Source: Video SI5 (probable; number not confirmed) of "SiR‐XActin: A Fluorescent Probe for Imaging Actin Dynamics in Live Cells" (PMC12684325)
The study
The authors make SiR-XActin, a simplified jasplakinolide-based far-red probe for actin filaments (F-actin), and compare it with the established jasplakinolide-based probe SiR-actin in fixed and live cells. Both carry the same dye, silicon rhodamine (SiR).

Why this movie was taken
It belongs to the tests of the probes in live-cell super-resolution STED microscopy, where the same small region is imaged many times. Left panel: SiR-actin; right panel: SiR-XActin, in different cells. The colour scale (black, red, orange, yellow to white) shows the intensity of the probe labelling F-actin. The matching figure used live U-2 OS cells stained for 2 h with 1 µM probe plus 10 µM verapamil (an efflux pump inhibitor) and 10 x 10 µm regions; that these conditions apply to this movie is inferred. A counter at the upper right runs from 0 to 29, without a unit; it may be a frame number. White scale bars have no printed length. The frame interval is not stated.

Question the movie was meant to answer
How does the fluorescence signal of each probe behave over repeated STED imaging of the same region?

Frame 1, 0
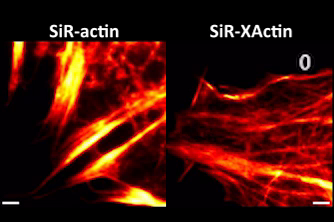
Both cells are held in shape by bundled actin filaments. In adherent cells such as U-2 OS, myosin II pulls on crosslinked bundles called stress fibres, whose ends are anchored to the substrate at focal adhesions, while actin subunits turn over within them. Both probes carry a jasplakinolide-derived ligand that binds between subunits of the filament. SiR is known to brighten on binding, so signal mainly reports probe sitting on F-actin. Jasplakinolide also stabilises filaments, so the label may slow the turnover it reports.

At the start, F-actin is well organised in both. The SiR-actin cell has thick bundles tapering toward the cell edge, probably to adhesions, with a looser mesh around rounded actin-poor gaps between them. The SiR-XActin cell has an inward-curved edge lined by a taut bundle, as expected of contractile cortex strung between anchor points, thin spikes that are probably filopodia or retraction fibres, and many fine fibres beside one heavy bundle.

Repeated STED will test how long each signal lasts: bleaching removes dye, while probe exchange could replace it. Bundle thickness differs between these cells, so starting brightness does not rank the probes; each must be judged against its own first frame.

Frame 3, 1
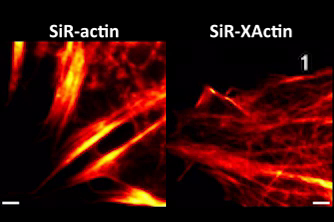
The SiR-XActin cell remodels its edge while the rest of its actin stays put. The bundle lining the inward curve no longer runs continuously: a straight segment now slopes from the corner into the cell, the middle of the arc is gone, and only faint F-actin, with a small hooked fibre, lies outside it. The corner has also shifted inward and its spike has shortened. Because the heavy bundle below holds its position, this is local movement, not stage drift. Probably myosin II pulled the bundle inward after an anchor or crosslink gave way, or the bundle broke; one frame cannot separate these, and light damage could contribute. The label evidently does not freeze this edge.

The SiR-actin cell keeps its bundle layout. Thick bundles in both cells dim modestly, most simply by bleaching, since their shape persists. At the remodelled edge, signal loss also reflects moved filaments, so steadier bundles are the better gauge of probe durability.

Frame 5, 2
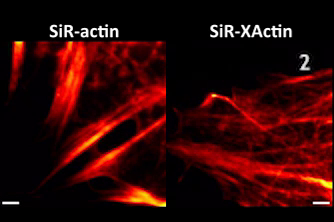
The SiR-XActin cell keeps drawing its edge inward. The displaced bundle's corner sits deeper in the cell, its inner end reaches further in to meet a fibre that has barely moved, and the small hooked fibre outside it is no longer distinct. This continued retraction fits an edge that has lost an anchor and is being pulled in by myosin II. The bundle now arches over a rounded crest instead of a sharp corner, so tension there has probably eased, though a pull from the side could also bend it. The heavy bundle below stays put.

The SiR-actin cell loses signal from thick bundles and loose mesh alike while its layout and actin-poor gaps hold. Loss without filament rearrangement points to bleaching outpacing any replacement by fresh probe. Over this step its thick bundles lose nearly a third of their brightness and SiR-XActin's heavy bundle about a sixth. This is the first sign of better signal retention, and display clipping does not explain it, because the heavy bundle's brightest stretch lies below the top of the scale and dims too.

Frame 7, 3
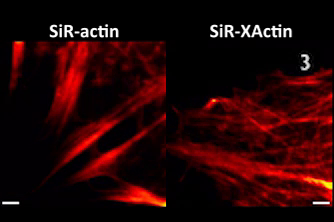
The retracting bundle in the SiR-XActin cell is coming apart. Its sloping middle is no longer a single taut line: a short bright remnant persists at the crest, slightly deeper in the cell, while thin fibres cross where its inner end lay. A bundle that has lost tension could splay and merge into the neighbouring network. Severing or a move out of focus would look similar, but bleaching alone would not, because nearby fine fibres stay visible. Near the upper edge, another bundle now shows as two parallel strands, so rearrangement is not confined to the crest.

The SiR-actin cell also moves a little: the inner part of its long diagonal bundle shifts away from its neighbour, widening the actin-poor space between them, while the tapered ends hold. Its bundles and mesh dim clearly again, even where position is unchanged, which fits continued bleaching. SiR-XActin's heavy bundle loses only about an eighth of its brightness over this step, against about a third for SiR-actin's thick bundles, strengthening the case for better retention.

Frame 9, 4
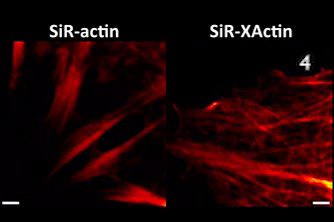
The SiR-XActin cell keeps pulling in its loosened edge. The bundle remnant at the crest has moved deeper and lost the arm that bent over toward the interior, leaving a short, straight rod. Loss of that arm while neighbouring fine fibres remain supports continued disassembly or merging into the network, though a tilt out of focus is possible. Farther along the edge, a shallow inward curve now spans two small peaks, with a bright strand just beneath, as expected if contractile actin is drawing in membrane between remaining attachments. The heavy bundle holds its place and most of its signal.

The SiR-actin cell dims again throughout. Its long diagonal bundle fades most along the inner stretch that shifted earlier, where some filaments may also have thinned or left focus. The bundle's fine outer tip looks shorter, but thin actin disappears first as signal falls, so this does not establish retraction. Fading in unmoved bundles still favours bleaching, and the gap in retention between the probes widens.

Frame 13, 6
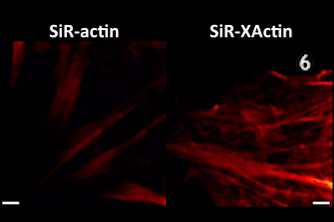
The SiR-XActin cell keeps reorganising its loosened actin while its main load-bearing bundle holds. At the crest, the short rod shrinks to a spot slightly deeper in the cell, and the crossing fibres behind it give way to blurred patches. This fits a slack bundle disassembling or collapsing into the network, though the patches could also be fibres tilting out of focus. Farther along the edge, F-actin now brightens along the flanks of the two peaks beside the inward curve. Signal gained against bleaching suggests filaments gathering there, probably aligned by tension between attachments, or moving into focus.

The SiR-actin cell loses much of its remaining signal. Its loose mesh nearly disappears and the inner diagonal bundle thins to faint strands, yet the thick bundles stay in place, so bleaching still explains most of the loss. That bundle's fine outer tip remains traceable, which argues against the retraction considered earlier. SiR-XActin's heavy bundle fades only slightly, so the retention gap widens.

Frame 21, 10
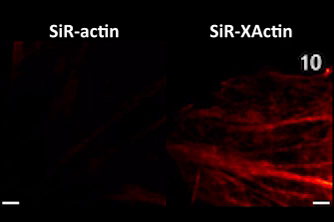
The SiR-XActin cell now spreads thin, actin-poor sheets outward on both sides of the heavy bundle. A fine mesh fills a lobe along the upper margin, which advances by about two scale-bar lengths beyond the two peaks. On the far side of the heavy bundle, faint mesh also extends outward by more than one and surrounds a thin spike that had stood free of the cell. The previously empty area gains signal while bundles fade, so labelled F-actin has arrived there. Probably a lamellipodium assembles new branched actin, although sliding of existing network or a focus change could contribute.

Behind the upper sheet, the fibre through the middle of the cell loses its kink and side branch and becomes a straighter line as the strands above it fade, which fits tension aligning neighbouring filaments. The crest spot disappears and the patches behind it spread out, completing the loss of the old edge bundle. The gathering at the two peaks was brief: one flank and the strand beneath fade, while the other peak shrinks to a bright spot.

The SiR-actin cell is almost dark, yet traces of its bundles lie where they were, so probe signal has gone rather than the filaments. SiR-XActin's heavy bundle dims only slightly. Since both probes carry the same dye, faster exchange could explain this, but so could denser labelling or a different light dose.

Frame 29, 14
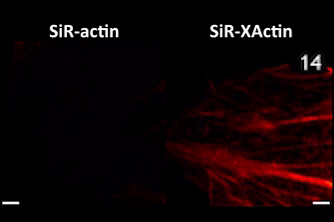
The SiR-XActin cell withdraws one margin while reshaping the other. On the far side of the heavy bundle, the sheet that had just spread pulls back by about one scale-bar length, and a thin marginal fibre moves steadily inward with it, so that protrusion was short-lived. The upper margin does not follow. Its lobe first recedes, but the notch beside it fills, and by now a very faint mesh again reaches about as far out as before, along a smoother slope. This fits a lamellipodium whose protrusion and retraction alternate along the edge. Thin spikes now stand along this margin; they may be filopodia, or retraction fibres left where the lobe drew back.

The middle fibre did not stay the continuous line described earlier: its edge-side half blurs into a diffuse patch, ending at a compact F-actin node where the intact inner half begins. Probably filaments that lost their outer anchor are being gathered there by myosin II; defocus could also blur them. The heavy bundle's edge-side part also looks broader and less fibrous, while its inner part stays taut and only slightly dimmer.

SiR-actin signal is nearly gone, so that cell's actin can no longer be followed, whereas SiR-XActin still reports remodelling.

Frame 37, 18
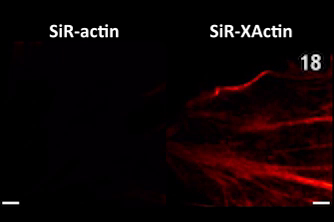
The SiR-XActin cell's upper sheet spreads, then collapses into a sharp F-actin cable. Faint mesh first pushes outward past the base of the spike and a broad band of F-actin builds along its rim. The sheet then pulls back abruptly by about two scale-bar lengths, leaving a bright, inward-curved line between a peak and the spike's base, while the spike collapses into a short hook. In other cells, actin is also bundled as a lamellipodium retracts (PMC3914813). Here the line becomes twice as bright at its peak while total signal along the margin rises by only about a fifth, which favours compaction of F-actin already in the band, probably helped by myosin II. A folded or upturned edge would also concentrate signal, and new assembly or fresh probe binding could supply the small gain. It is not a general recovery, because the interior network keeps fading.

On the far side, the thin fibre still moves inward but no longer marks the margin: very faint mesh now spreads outward beyond it. The heavy bundle's edge-side part becomes fainter and more diffuse while its inner part holds. The middle fibre's compact node disperses early, so the gathering proposed before was at most brief. SiR-actin shows only traces, and nothing suggests replenishment by fresh probe.

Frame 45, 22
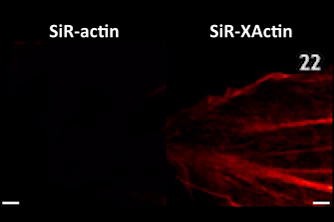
The SiR-XActin cell outlines its far-side sheet with a new F-actin line while its upper edge continues to withdraw. On the upper margin, the hook at the end of the sharp cable gives way and moves inward, so the inward curve straightens into a slope. This fits loss of the hook's anchor, letting tension redraw the edge between remaining attachments. F-actin then concentrates briefly into a very bright spot near the former hook, before that part of the cable dims and frays into small outward projections; its inner stretch stays continuous. Probably the slackened cortex crumpled or folded; short retraction fibres or ruffles are alternatives. The spot's brevity favours local compaction or folding over lasting assembly.

On the far side, a thin, angular line appears well outside the older marginal fibre, which merges into the inner fibres. The line runs along the outer limit of the faint mesh that had spread there, so this is a new edge structure, probably rim actin gathered as the sheet stops advancing and begins to retract. Its corner then gives way and part of it buckles into wavy strands, suggesting lost tension. Meanwhile the inner parts of the heavy bundle and middle fibre hold their lines with little further fading, so they probably still bear load. SiR-actin stays at trace level.

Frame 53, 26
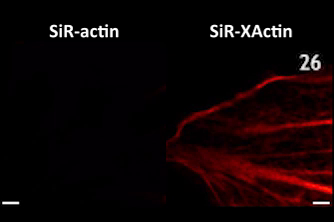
The SiR-XActin cell gathers its withdrawing margin into one continuous F-actin cable. The faint network near the outer end gives way abruptly to a thin line curving down toward the heavy bundle's outer end. This line joins the older cable, whose frayed projections then flatten into a mostly smooth slope. Probably myosin II takes up slack and compacts cortical filaments as the membrane retracts, although a folded edge could also concentrate signal.

On the far side, the sheet now withdraws by about one scale-bar length and the wavy strands are replaced by straighter fibres along an inward-curved edge, as if tension has returned there too. Both margins now converge near the heavy bundle's outer end, where an attachment probably remains, perhaps beyond the imaged region. The inner bundles persist with little further dimming.

SiR-actin's last traces are barely detectable, whereas SiR-XActin still resolves newly gathered structures, which also shows that its label does not prevent large-scale remodelling.

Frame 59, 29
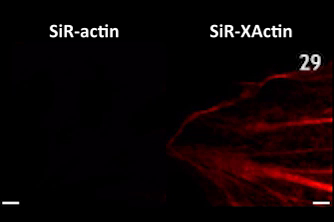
The SiR-XActin cell partly undoes its new edge cable while both margins close toward a single tip. Along the upper slope, the cable first broadens into two loosely separated strands. It then gives way to a step, leaving a diffuse F-actin patch and a thin outward spike beside an actin-poor pocket. Probably crosslinks or an attachment failed and the cortex splayed as myosin II kept pulling, with the spike left as a retraction fibre; local protrusion or folding could look similar.

Near the heavy bundle's outer end, the blunt margin narrows to a point as the far edge moves inward and its fibres soften. The tip now lies almost at the region's border, so the remaining attachment may be close by rather than well beyond it. The inner bundles hold their lines.

SiR-actin is effectively undetectable, whereas SiR-XActin still resolves bundles and fresh remodelling. In these two cells, SiR-XActin's signal lasts longer under repeated STED, but the frames cannot show whether exchange, labelling density or light dose is responsible.

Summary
Adherent cells hold their shape with F-actin bundles that are typically pulled by myosin II and anchored at adhesions. Both probes report F-actin through jasplakinolide-derived ligands.

At clock 0, both cells show well-organised bundles. The SiR-actin cell largely keeps its layout, with a small shift of its diagonal bundle at clock 3, but its signal falls everywhere. Traces at clock 10 still lie along the bundles, so dye signal was lost rather than filaments; after that its actin cannot be followed.

The SiR-XActin cell remodels throughout. The taut bundle along its inward-curved edge breaks or detaches by clock 1 and is gone by 10. Thin actin sheets then spread outward on both sides: the far one reaches out by 10, withdraws, and spreads again by 18–21; the upper one advances, with an interruption, until 17. Each sheet ends by retracting into a thin edge line. The upper cable forms abruptly at 18, frays by 22, becomes continuous from 23–26 and partly splays by 29, when the margins meet at a tip. Meanwhile the inner parts of the heavy bundle and middle fibre hold their lines. Probably lamellipodial protrusion alternates with myosin II-driven retraction between attachments, but none of these was labelled.

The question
The movie answers the question clearly for these two regions, but only partly for the probes in general. In the thick bundles both probes lose about a quarter of their displayed brightness in the first step. SiR-actin then keeps falling, to about a third of its start at clock 3, 2% at 10 and the display floor by 29. SiR-XActin falls to about half at clock 4 and then nearly levels off, with close to 40% left at 10 and 30% at 29, so bundles and new edge structures stay resolved. Clipping is negligible and does not create the difference. A plateau is what replacement of bleached probe would give, as exchangeable labels do in other STED work (PMC9706782), but a better-protected fraction of dye would also fit. One cell per probe, brightness read from a colour display, unstated light dose and no interval prevent a bleaching rate. The movie cannot show whether probe exchange, labelling density or exposure explains the difference.

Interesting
First, the SiR-XActin cell's margins spread as thin sheets and then withdraw to a tip (clocks 6–29). I am fairly confident of the movement, but its cause is open: light damage, a probe effect or ordinary motility, in which cells form transient lamellipodia spontaneously (PMC3914813), could each drive it. Compare STED-exposed, low-light and unlabelled cells, with and without a myosin II inhibitor, while imaging adhesions.

Second, its edge cable brightens against bleaching (clock 18). Its peak doubles while total signal along the margin rises by only about a fifth, so I am moderately confident that this was compaction of the sheet's actin rather than assembly. Imaging membrane, myosin II and a second actin reporter in 3D, with and without formin or Arp2/3 inhibitors, would separate folding, compaction and assembly.

Third, the outer parts of its heavy bundle and middle fibre become diffuse while their inner parts stay sharp (clocks 14–29). Lost outer anchorage could cause this, as could defocus; my confidence is low to moderate. Imaging z-stacks with an adhesion marker, and cutting a bundle's outer end with a laser, would test it.

